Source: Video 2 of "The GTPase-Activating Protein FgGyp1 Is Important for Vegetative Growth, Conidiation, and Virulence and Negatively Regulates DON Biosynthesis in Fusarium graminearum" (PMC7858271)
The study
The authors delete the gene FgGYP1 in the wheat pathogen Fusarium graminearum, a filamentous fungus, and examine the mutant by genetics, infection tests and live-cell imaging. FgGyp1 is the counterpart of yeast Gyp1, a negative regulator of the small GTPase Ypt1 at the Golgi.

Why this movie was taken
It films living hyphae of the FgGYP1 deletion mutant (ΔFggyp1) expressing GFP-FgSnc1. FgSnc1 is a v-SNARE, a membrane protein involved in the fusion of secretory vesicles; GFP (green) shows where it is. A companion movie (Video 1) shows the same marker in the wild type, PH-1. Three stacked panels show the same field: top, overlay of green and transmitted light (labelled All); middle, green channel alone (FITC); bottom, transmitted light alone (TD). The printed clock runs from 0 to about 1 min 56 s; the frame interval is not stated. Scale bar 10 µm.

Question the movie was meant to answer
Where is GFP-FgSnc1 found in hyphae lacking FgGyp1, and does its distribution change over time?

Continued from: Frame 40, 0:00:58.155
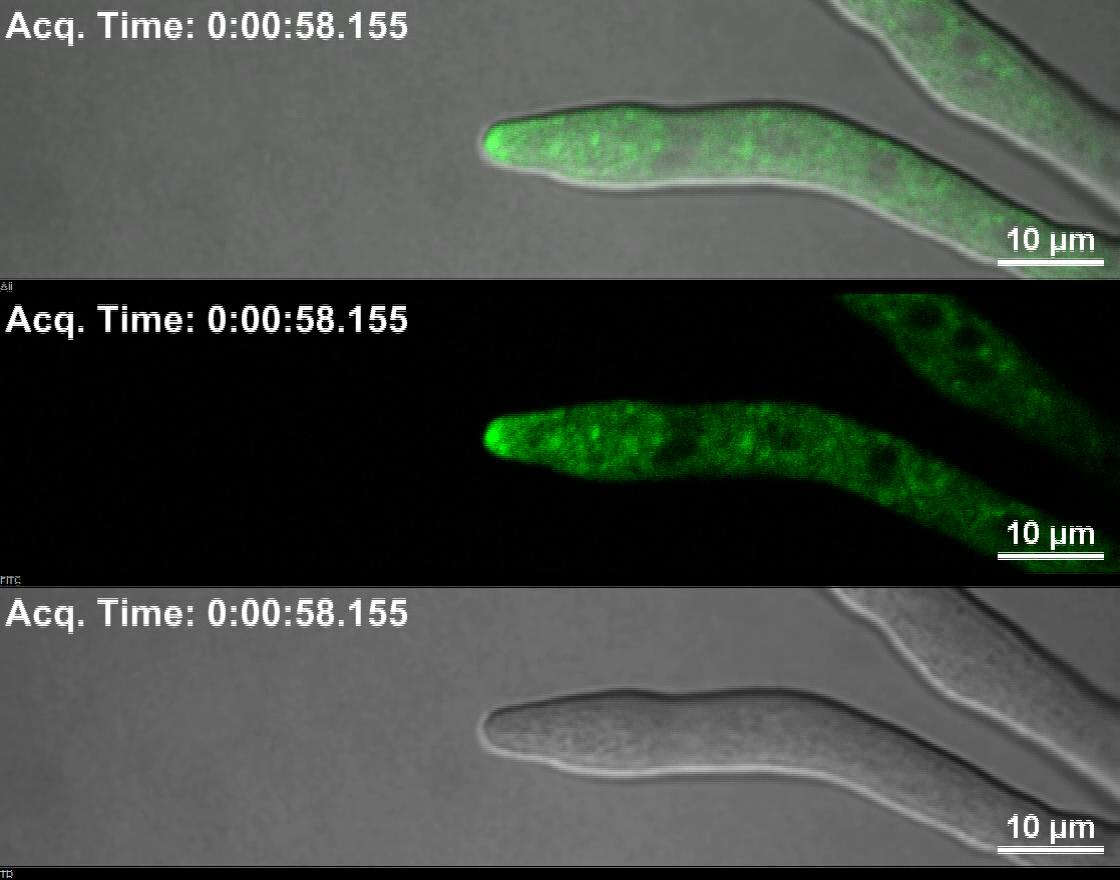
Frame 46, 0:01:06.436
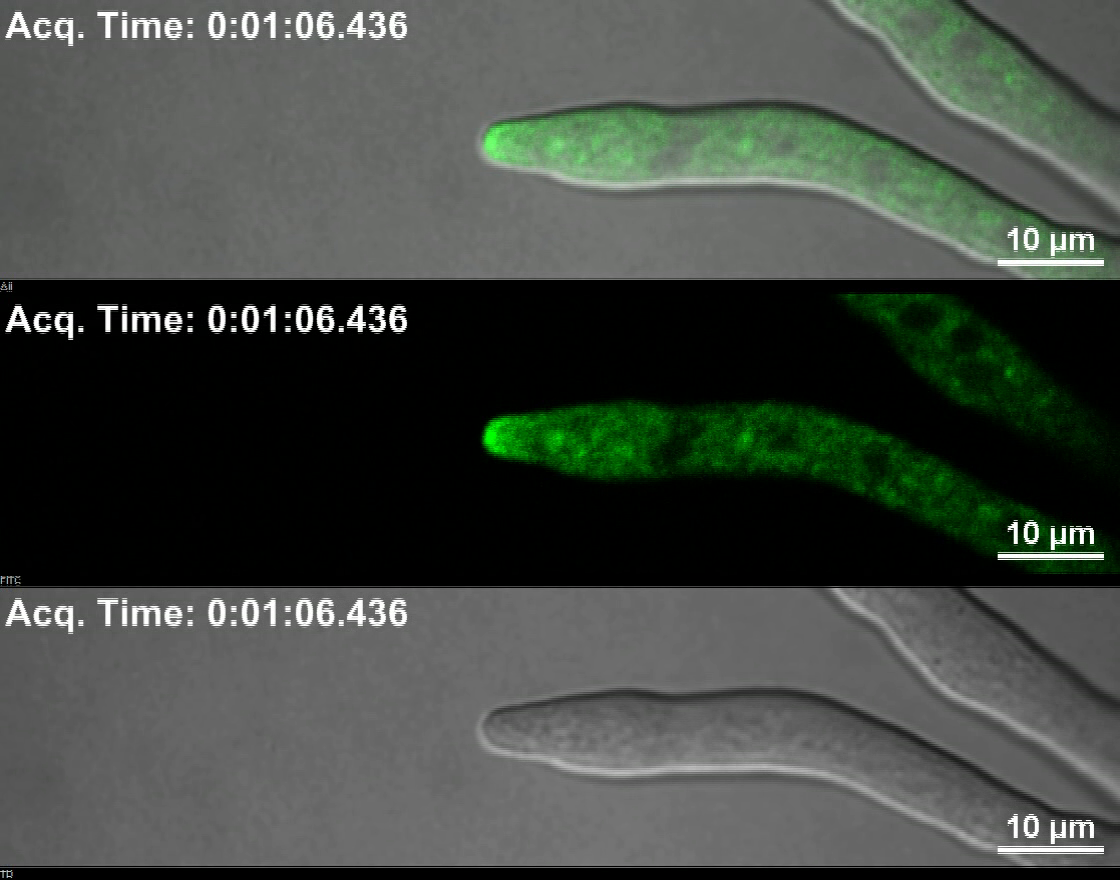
The mutant hypha's internal FgSnc1 pool again contains slow components. The punctum I followed in the swollen region is still at its site at 62.3 s but has blurred into the haze by 66.4 s, so it stayed put for about 12 s and then dispersed, moved off or left the section. A second punctum nearer the tip, in the taper, occupies almost the same site in all three acquisitions and is now the clearest spot there, and the one between the foremost and middle excluded compartments persists too. These bodies strengthen the case for slow Golgi elements or tethered endosomes, though none is identified.

The apical cap first spreads back into the taper and then occupies a broader, blunter zone, a small fluctuation in a cap whose total signal is nearly unchanged. FgSnc1 remains polarized while the tip creeps forward, by less than 0.1 µm here.

The foremost excluded compartment again lies in a slanting dim zone across most of the hypha, so its small oval shape was temporary. The neighbouring hypha's pair becomes larger and clearer in outline, which could again be organelles shifting through the section.

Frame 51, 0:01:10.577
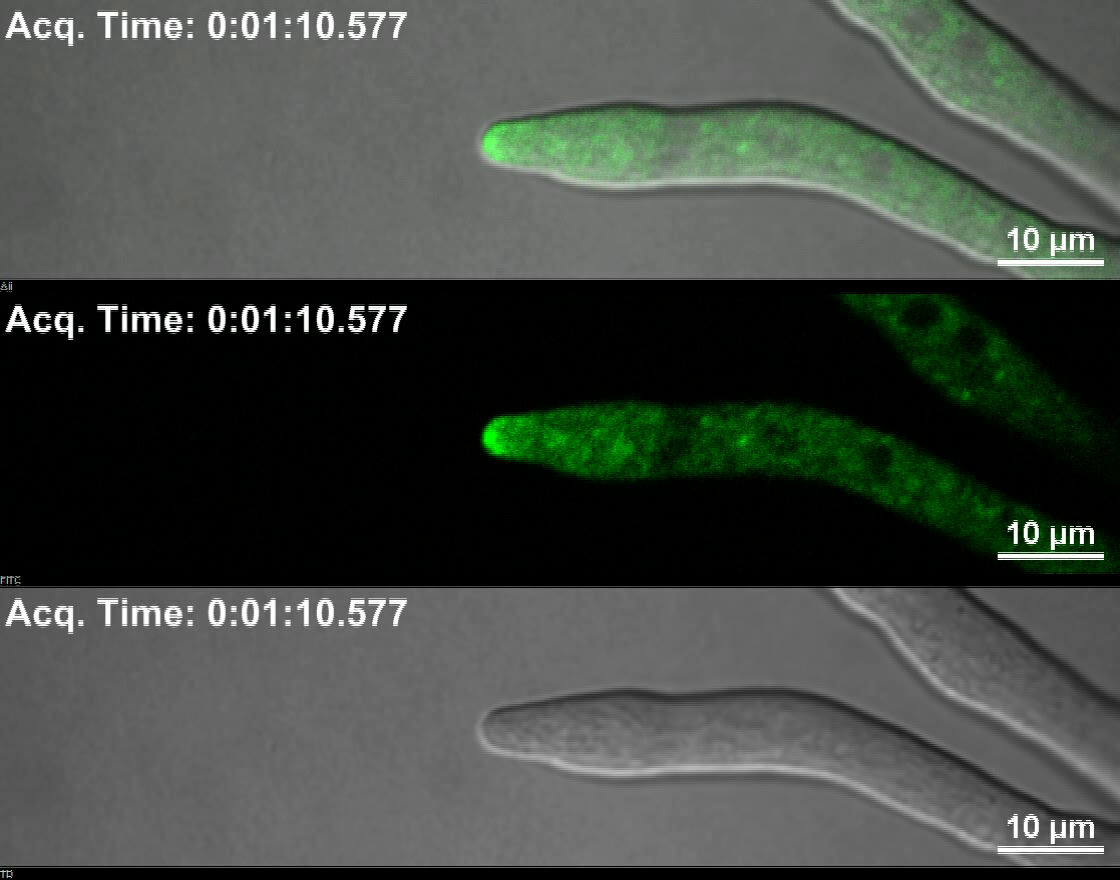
The mutant hypha draws its apical FgSnc1 back into a compact, bright cap, so the broader zone seen 4 s earlier was only a brief fluctuation. A burst of vesicle fusion or local retrieval could redistribute the marker this fast, but so could a small change in optical section. The tip adds another 0.1 µm or less, reaching nearly 1 µm beyond its starting point.

The slow punctum in the taper loses its sharp outline, leaving a weaker, elongated patch at the same site, and a brighter clump appears in the swollen region. The taper body may be dispersing or leaving focus. By contrast, the punctum between the foremost and middle excluded compartments keeps its site within about 0.5 µm and becomes sharper. It has been followed for more than 35 s and has drifted less than 1 µm, toward the tip, making it the best candidate yet for a slow Golgi element or tethered endosome. The internal pool thus still mixes persistent and transient bodies, without net build-up.

The foremost excluded compartment loses contrast while the rearmost sharpens, again arguing against a uniform focus shift.

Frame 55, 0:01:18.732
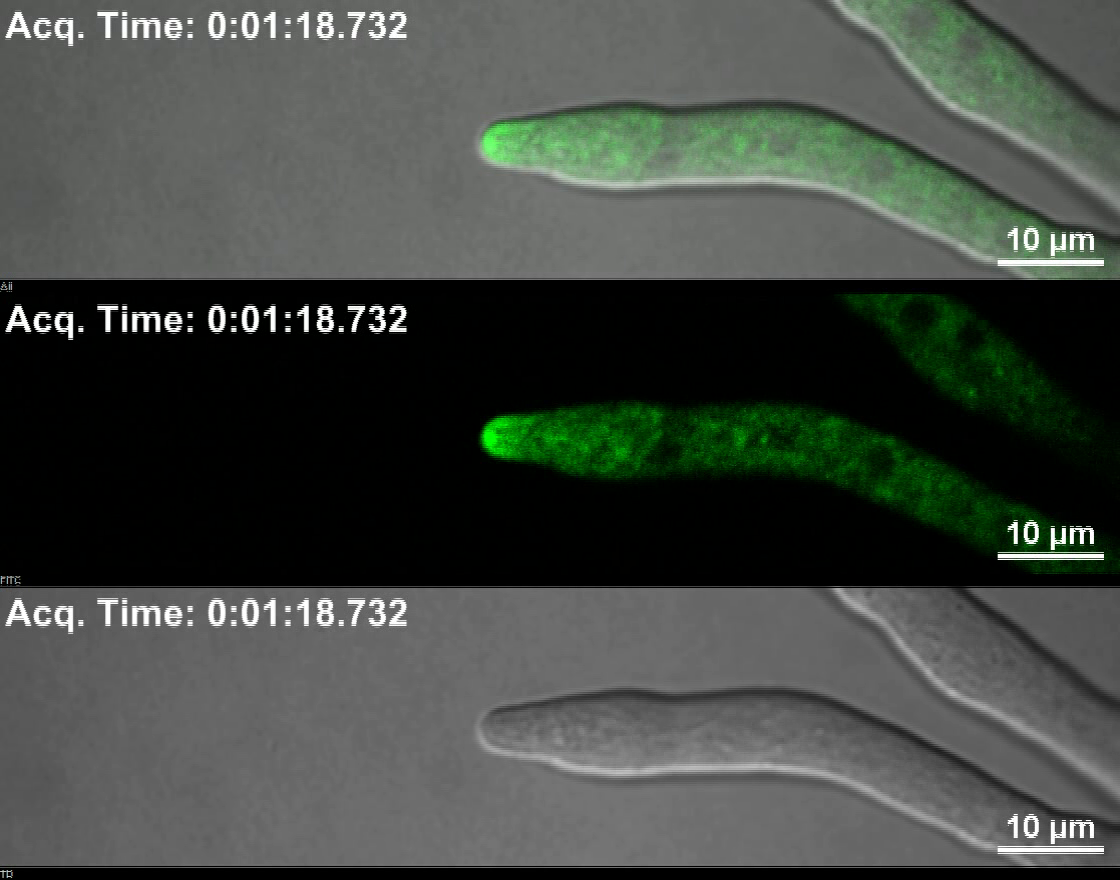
The mutant hypha keeps FgSnc1 polarized while its apical pool begins to spread backward. At 74.7 s a bright cap already grades into signal about 3–4 µm deep, and at 78.7 s this extension remains, with streaks along and between the flanks. The zone 2–4 µm behind the tip has gained about 10% since 70.6 s although the cytoplasm farther back is dimming, so bleaching cannot explain the gain. Newly arriving vesicles or marker spreading within the plasma membrane could both produce it; so could a shift in optical section. Similar small broadenings have reversed before, so it isn't evidence that retrieval is failing. The tip advances a further 0.1 µm.

The punctum between the foremost and middle excluded compartments stays within about 0.5 µm for another 8 s, now with a second bright spot beside it, which strengthens the case for a slow or tethered body. The clump in the swollen region, in contrast, breaks up, leaving one bright spot.

The foremost excluded compartment regains a clear oval near one flank, and FgSnc1 lines its front border as a slanting band. This could be membrane or cytoplasm pressed against the organelle, and does not show whether it is a nucleus or a vacuole.

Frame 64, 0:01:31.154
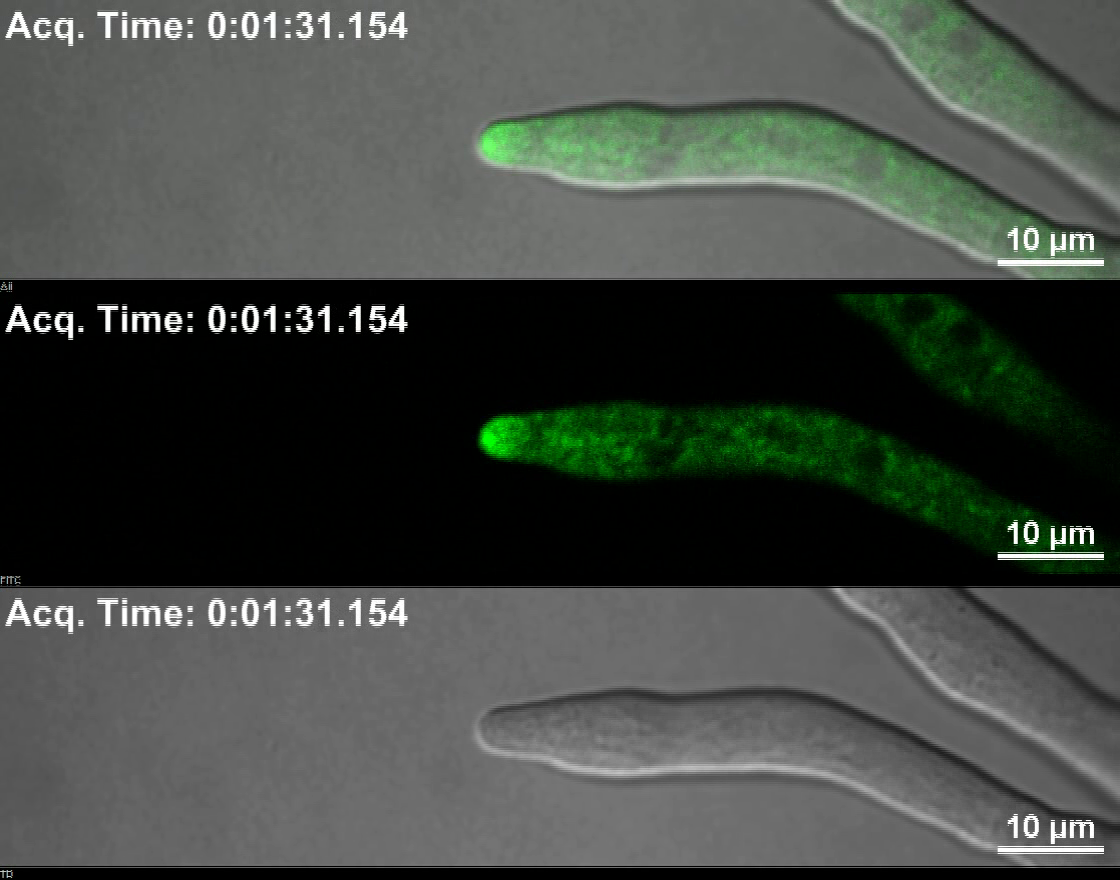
The mutant hypha keeps enlarging its apical FgSnc1 pool. The cap brightens and looks more compact at 82.9 s, without losing the signal behind it; by 87.0 s the marker fills a bounded dome nearly 4 µm long, and by 91.2 s a rounded zone over 4 µm long, still brightest at the tip and set off from the taper by a narrow dimmer band. Vesicles gathering before fusion could fill the dome, as could a section closer to the dome's surface membrane. It is too broad to call a Spitzenkörper, the compact vesicle cluster of growing tips, without a second marker. The tip advances about 0.17 µm in 12 s, its usual pace, so the larger pool brings no growth pulse.

The paired puncta between the foremost and middle excluded compartments lose contrast but stay near their sites, the older one now in place for about a minute. A spot near the rear of the swollen region also holds position. The foremost compartment again joins a dim zone slanting across the hypha, while the rearmost lies nearly 1 µm closer to the tip, consistent with slow organelle movement or deformation.

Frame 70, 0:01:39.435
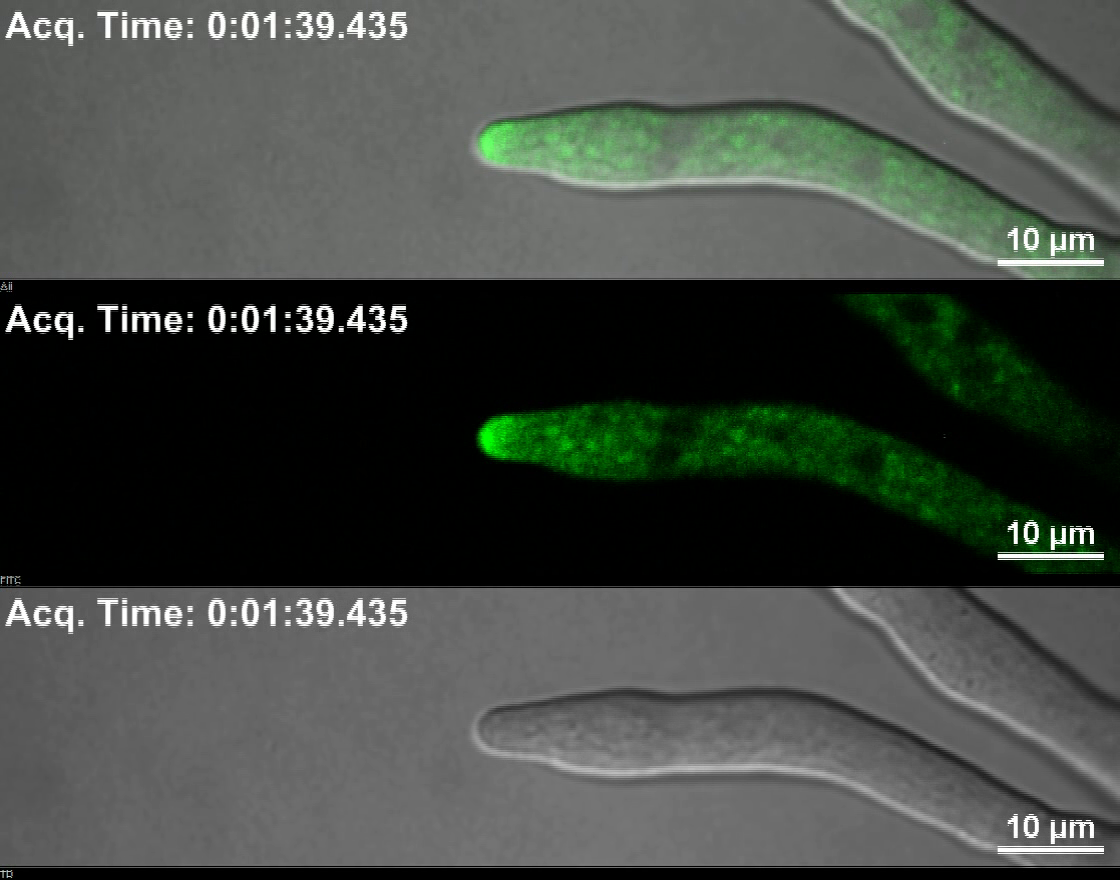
The mutant hypha rearranges FgSnc1 within an apical pool that stays enlarged. By 95.3 s the brightest signal follows the apical membrane as a crescent with a weaker zone behind it, and by 99.4 s a solid, compact cap fills the front 2–3 µm. The dimmer band behind the dome fades. Vesicles that had filled the dome may have fused, or the optical section may have shifted. The total signal near the tip does not fall, and the tip advances by 0.13 µm, its usual pace, so this gives no evidence of a growth pulse.

Behind the tip, FgSnc1 gathers into discrete, rounded puncta just under 1 µm across, spread through the swollen region and beyond the foremost excluded compartment. Their size and scatter would suit Golgi elements or endosomes. Similar clumping has reversed before, but the spot near the rear of the swollen region has lasted about 16 s.

The foremost excluded zone resolves into two dark areas near opposite flanks, so it may be two organelles or one lobed one. In the neighbouring hypha, the front compartment of the pair slips toward the edge of the imaged field while the other fades.

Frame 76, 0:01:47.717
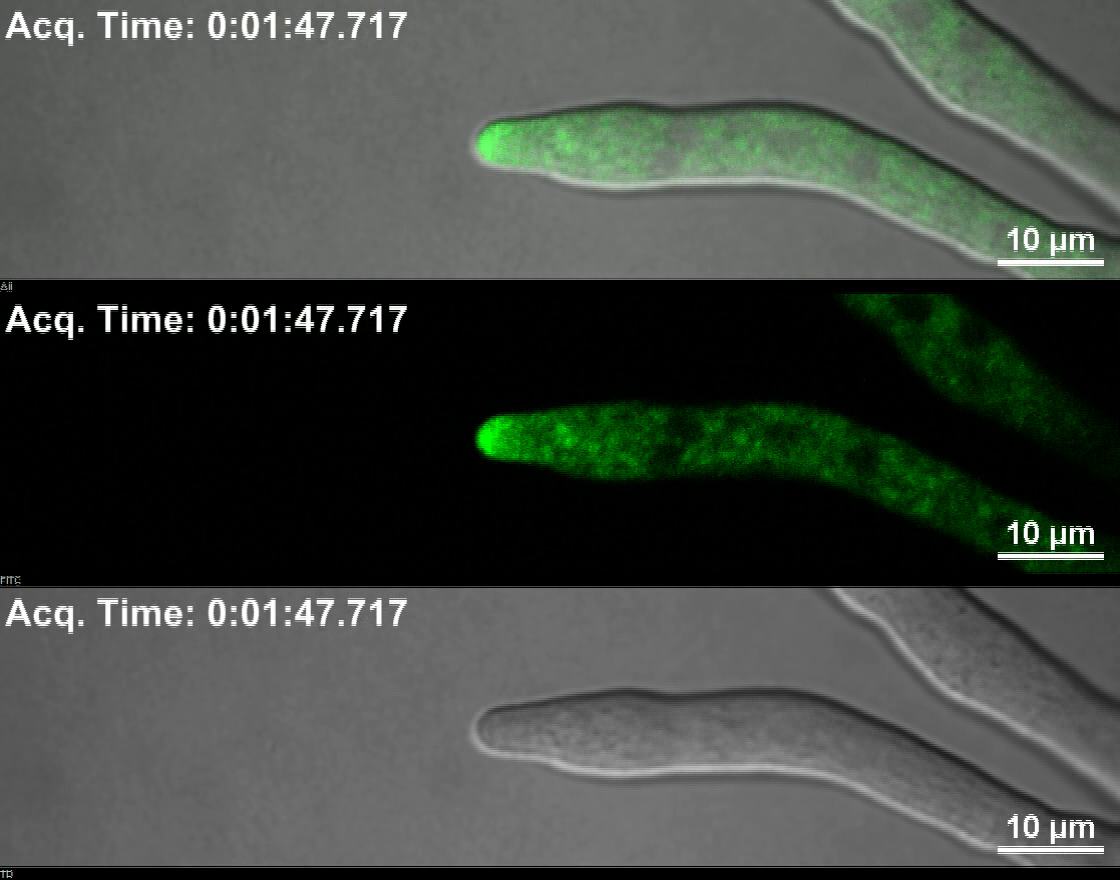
The mutant hypha keeps its enlarged apical FgSnc1 cap and loses some of the clumping seen 8 s ago. By 103.6 s the rounded puncta in the swollen region are fewer, and by 107.7 s finer grains and haze occupy much of it. A bright pair of puncta in the taper, about 8 µm behind the tip, is the exception. At 107.7 s a distinct spot remains within about 0.5 µm of the rear one's site, where a spot has been visible since 95.3 s, and the spot near the rear of the swollen region also lingers. Slow Golgi elements or tethered endosomes would explain this, though replacement by similar bodies cannot be excluded.

FgSnc1 still peaks at the apex, filling the first 3 µm of the dome, and the zone 2–4 µm behind the tip is at least as bright as at 99.4 s while the cytoplasm farther back is no brighter. The tip advances about 0.14 µm, in line with its steady rate.

Of the two dark areas in the foremost excluded zone, the one nearer one flank darkens at 103.6 s, then fades by 107.7 s while its partner on the opposite flank becomes clearer, consistent with organelles shifting through the section or one deforming.

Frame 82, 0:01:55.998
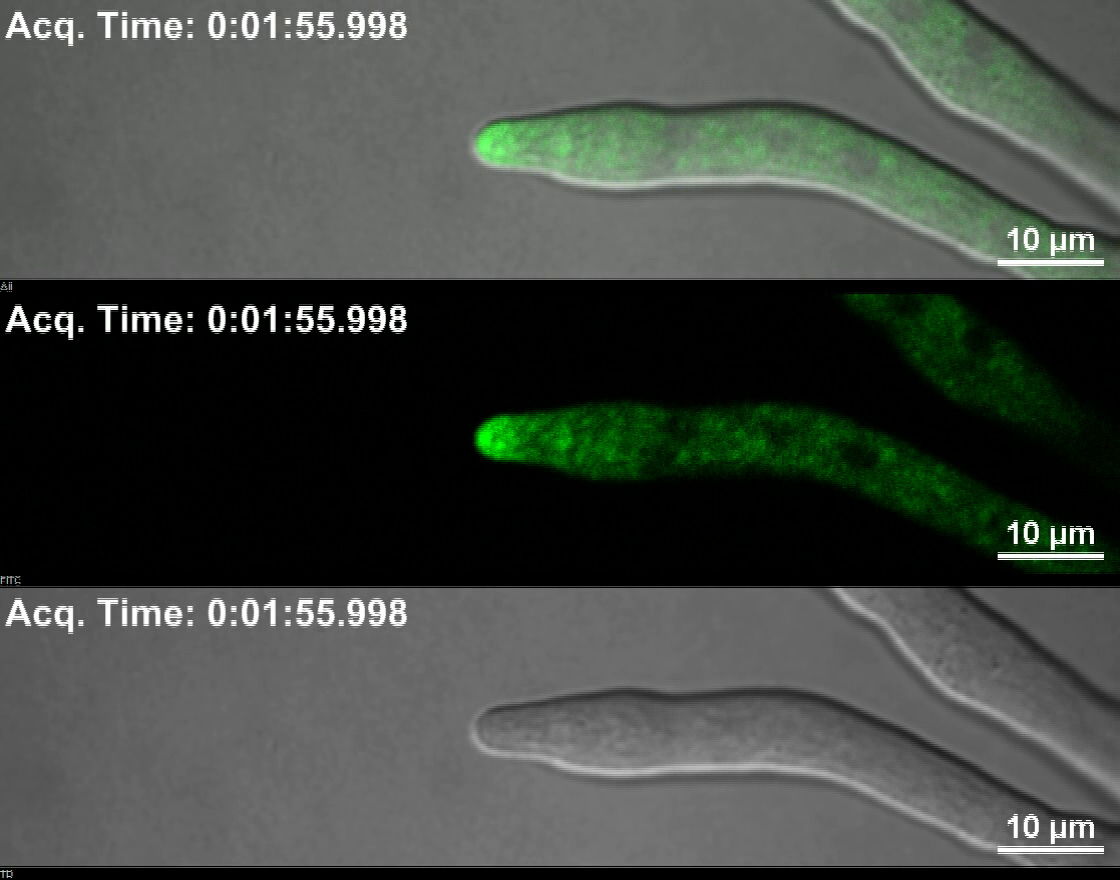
The mutant hypha ends the recording with FgSnc1 still polarized at its apex and a persistent internal pool. The cap is compact at 111.9 s, then by 116.0 s fills the first 3–4 µm as a mottled, rounded zone with faint streaks into the taper. Vesicles gathering before fusion could explain this, as could a slight section shift. It continues a trend: signal in the first 4 µm has risen about 15% since 70 s, while the swollen region has dimmed. The tip has extended 1.6 µm in 2 min.

The bright site in the taper persists within roughly 1 µm, now about 20 s after it appeared, supporting a slow Golgi element or endosome. The swollen region becomes finer and hazier, while the rearmost excluded compartment sharpens and the middle one fades.

Over about 2 min, then, FgSnc1 keeps one basic pattern but becomes modestly more concentrated at the apex. Losing FgGyp1 does not abolish apical delivery. The companion wild-type hypha lines its flanks with FgSnc1, about three times brighter than its cytoplasm; this mutant hypha never does, so the marker's supply to the flanking membrane, or its retention there, is reduced.

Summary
In a fungal hypha, vesicles carrying FgSnc1 fuse at the tip to supply membrane and wall enzymes, and endocytosis probably returns the SNARE for reuse, as in yeast (PMC5663479). In this ΔFggyp1 hypha, FgSnc1 stays brightest at the apex throughout, with a second pool in subapical puncta and haze.

The tip extends steadily by 1.6 µm over 116 s, about 0.85 µm/min, while the flanks and swollen region stay put. The cap therefore moves with a growing tip. The wild-type hypha in the companion movie extends about five times faster, 4.3 µm/min, though this compares one hypha of each strain.

For the first 70 s the apical pool fluctuates without net change. It then enlarges, until signal in the first 4 µm is about 15% higher by the end, while the swollen region dims by nearly a third over the whole movie. Puncta clump and disperse, for example at 33 and 99 s, but several hold nearly the same site for 20–60 s. The compartments excluding FgSnc1 also move: the rearmost by about 3 µm toward the tip.

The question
The movie answers this well for one hypha. Without FgGyp1, GFP-FgSnc1 lies in an apical cap and in abundant subapical puncta and haze, with no line along the flanks at any time: the flanks are no brighter than the cytoplasm. In the wild-type movie, FgSnc1 forms a continuous plasma-membrane line 2.5–3 times brighter than the cytoplasm, plus a compact apical spot. Loss of FgGyp1 thus spares apical accumulation but goes with loss of marker from the flanking membrane and relatively more inside. The basic pattern is stable over 116 s; the apical pool grows modestly from about 70 s. Bleaching probably explains much of the cytoplasmic dimming, since wild type dims too, but not the apical rise. The movie cannot identify the puncta, resolve fast carriers at about 4 s intervals, or tell failed export from excess retrieval. More hyphae are needed.

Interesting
1. This pattern resembles published hyphae with dominant-negative FgRab1, the Ypt1 counterpart, in which FgSnc1 leaves the plasma membrane but remains at the tip; constitutively active FgRab1 left it normal (PMC8776137). Simple over-activity of FgYpt1 may therefore not explain the defect; blocked GTPase cycling is one guess. My confidence in the missing line is high, in the mechanism low. Test by expressing GAP-dead FgGyp1 and locked FgRab1 forms in the mutant, with FgSnc1 and Golgi markers.

2. The apical pool enlarges from about 70 s although tip speed stays constant, so more FgSnc1 at the apex does not bring faster growth here. Vesicles may be arriving faster than they fuse or are retrieved. My confidence is moderate for the rise, low for the cause, because a shifting optical section could mimic it. Test with fast z-stacks, FM4-64 and an exocyst marker, in both strains.

3. The rearmost excluded compartment moves toward the tip at about 1.7 µm/min, twice the tip's speed. The foremost zone shifts forward by up to 5 µm, less certainly because it later shows two dark lobes, while the middle one moves only 1 µm. Unequal movement argues against uniform cytoplasmic flow and suits individually moved nuclei or vacuoles. Test with a histone marker, a vacuole dye and microtubule inhibition.

4. One FgSnc1 punctum between the foremost and middle compartments lasts about a minute, drifting about 1 µm tipward, while others vanish between images. This suggests slow Golgi elements or tethered endosomes among faster carriers. My confidence is fairly high for persistence, low for identity. Test by subsecond imaging with Golgi and endosome markers.

